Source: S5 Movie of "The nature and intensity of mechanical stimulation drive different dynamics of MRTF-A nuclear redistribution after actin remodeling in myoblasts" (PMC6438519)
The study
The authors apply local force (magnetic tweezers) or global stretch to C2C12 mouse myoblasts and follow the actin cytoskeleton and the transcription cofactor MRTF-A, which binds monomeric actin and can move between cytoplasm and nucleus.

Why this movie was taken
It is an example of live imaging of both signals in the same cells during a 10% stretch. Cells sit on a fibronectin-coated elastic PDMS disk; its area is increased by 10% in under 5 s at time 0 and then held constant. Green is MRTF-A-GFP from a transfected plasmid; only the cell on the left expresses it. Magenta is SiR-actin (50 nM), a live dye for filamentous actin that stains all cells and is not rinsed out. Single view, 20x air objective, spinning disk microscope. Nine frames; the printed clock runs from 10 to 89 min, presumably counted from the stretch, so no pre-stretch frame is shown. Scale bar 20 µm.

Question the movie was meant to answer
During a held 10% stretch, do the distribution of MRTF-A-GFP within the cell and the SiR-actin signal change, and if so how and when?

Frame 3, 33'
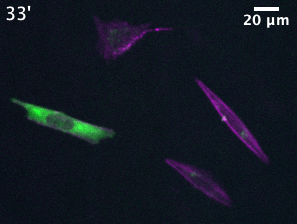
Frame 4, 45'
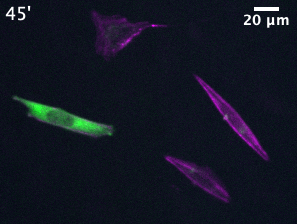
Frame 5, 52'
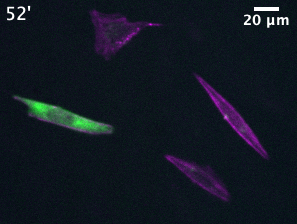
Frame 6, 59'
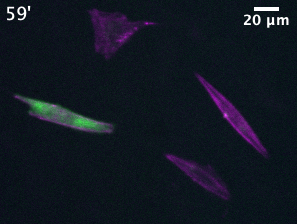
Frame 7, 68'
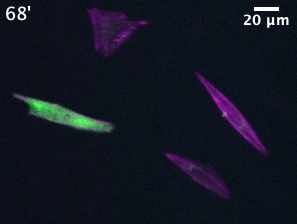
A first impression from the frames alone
Late, graded nuclear entry of MRTF-A that stops near parity with the cytoplasm. Frames: the nucleus stays at about 36% of cytoplasmic level to 33 min, then reads about 44, 47, 55, 70 and 93% at 45, 52, 59, 68 and 78 min, and 87% at 89 min. The dim oval does not return at 68 or 89 min, when perinuclear signal in the neighbours is sharp, so blur alone is unlikely. Knowledge: direct actin drugs or serum can move MRTF-A within minutes, and the study's other 10% stretch cells were nuclear by 7-23 min and had lost it by 70 min. Inference: this cell may respond to slow cytoskeletal remodelling rather than to the load itself, or it may be showing a second wave after an early response missed before 10 min. A spontaneous or imaging-induced shift is also possible. Stopping near parity suggests reduced export or partial unmasking rather than full release from monomer.

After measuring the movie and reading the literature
Slow, late MRTF-A entry into a stretched cell's nucleus
In one myoblast held stretched, the gene-regulating protein MRTF-A stayed out of the nucleus for about half an hour and then entered over the next 45 minutes until nucleus and cytoplasm looked almost equal, a slow response that the source paper already reports and plots.

Untested first: no unstretched movie, z-stack or transport assay is available, so neither cause nor mechanism can be settled for this cell.

MRTF-A is kept in the cytoplasm by actin monomers and can enter the nucleus when monomers are used up. In the only GFP cell of this movie (1 of 1), the nucleus/cytoplasm ratio is flat at 0.38-0.42 from 10 to 33 min, climbs to 0.89 at 78 min and is 0.84 at 89 min. The nuclear share of cell fluorescence doubles, 0.15 to 0.29. In-plane blur cannot do this: enough blur to reach 0.67 softens edges about fourfold, but the real edges stay sharp. The gain fills the former dim oval up to its border. Correcting for clipped cytoplasm puts the plateau near 0.82. An axial shift of the nucleus relative to focus remains possible, and the 59-min frame is dim and soft.

SiR-actin in this cell rises from 1.07 to 1.74 times its 33-min level between 45 and 68 min, when three neighbours hardly change; they brighten at 78-89 min. This fits filament growth accompanying entry in this cell. Yet over all frames even the neighbours' SiR correlates with the ratio (rho 0.70-0.90), so correlation is weak evidence.

Late movement to parity recurs in 1 of 5 cells measured in three other movies: the S3 cell at 30% strain, nuclear at 11 min, cytoplasmic at 40-75, at parity by 110 and slightly above at 114. The other four are an excluded-throughout cell, an early transient, a cell nuclear from the start, and a bead-pulled cell nuclear by 22 min. S4 cells carry extra actin, so they are not a like-for-like contrast.

The source paper already contains the finding. The S5 legend states it; the text describes slow accumulation after 20 min, saturating after 80, through a homogeneous intermediate; Figs 3A-C and 4B plot it against controls, and S6 Fig shows the three states. Late remodelling as the driver is the authors' own correlation. Controls show similar events at about a third of the cumulative level, and the authors admit a small drift in unstretched SiR cells, so chance or imaging cannot be excluded here.

Reading the stop near parity as reduced export or partial unmasking is unsupported: one cell, two frames. The nearest other paper opened reports a 2 h plateau under cyclic stretch. What remains new is one cell's numerical trace.

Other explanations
1. Spontaneous, imaging- or SiR-driven shift: about 0.35 as cause in this cell. For: unstretched controls reach about 0.13 cumulative accumulation events against 0.42 at 10% (read off Fig 3C), so roughly a third as many; the authors concede a small late rise of SiR and nuclear MRTF-A in unstretched SiR cells. Against: rate higher under stretch. Untestable on 1 cell.
2. Focal-plane shift or cytoplasm overlying the nucleus: about 0.1. For: NA 0.45, no z-stack, brightness jumps, cell drifting about 12 px relative to neighbours. Against: edges stay sharp, cell area and width stable, and the change is monotonic over five frames. Not fully excluded.
3. Second wave after an unseen response before 10 min: about 0.2, overlapping the best reading. For: 1 of 5 other cells (S3, 30% strain) does this, and Fig 4B shows early and late phases. Against: nothing of it visible here.
4. Reduced export or partial unmasking from the stop near parity: no test available. Two plateau frames, clipping, and S3's cell passing through 0.98 to 1.12 speak against reading parity as an end point.

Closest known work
PMC6438519 (source, opened): same cells, strain, dye and late slow accumulation with an H state. Left as new: only the numerical trace of one cell. 
PMC4346610 (opened at MRTF-A passages): fibroblasts on soft pillars, nuclear MRTF-A reaching a plateau at 2 h of cyclic stretch, reversible; differs in cyclic load, soft substrate and cell type. 
Not opened, abstracts only: PMC6249979, PMC7910472 (actin control of MRTF-A). The source's ref 37 (HeLa, force) was not found and not read.

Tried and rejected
Dark-spot depth as proof of nucleoli: the filter responds to the oval's edge. Frequency-based focus metric: too flat to separate frames. Whole-cell green as expression level: jumps between frames. My first statement that SiR rises in all cells together: corrected, neighbours rise only from 78 min. My first repeat count by movie alone: replaced by a count of cells. S4 right-cell ratios at 23-43 min (up to 12.6): not used, weak reference region. First reader's comparison with S4 as other 10% cells: not like for like, since S4 cells co-express mCherry-actin and carry no SiR-actin; the paper reports that mCherry-actin suppresses the population response, although 2 of 2 measured S4 cells were nuclear early.

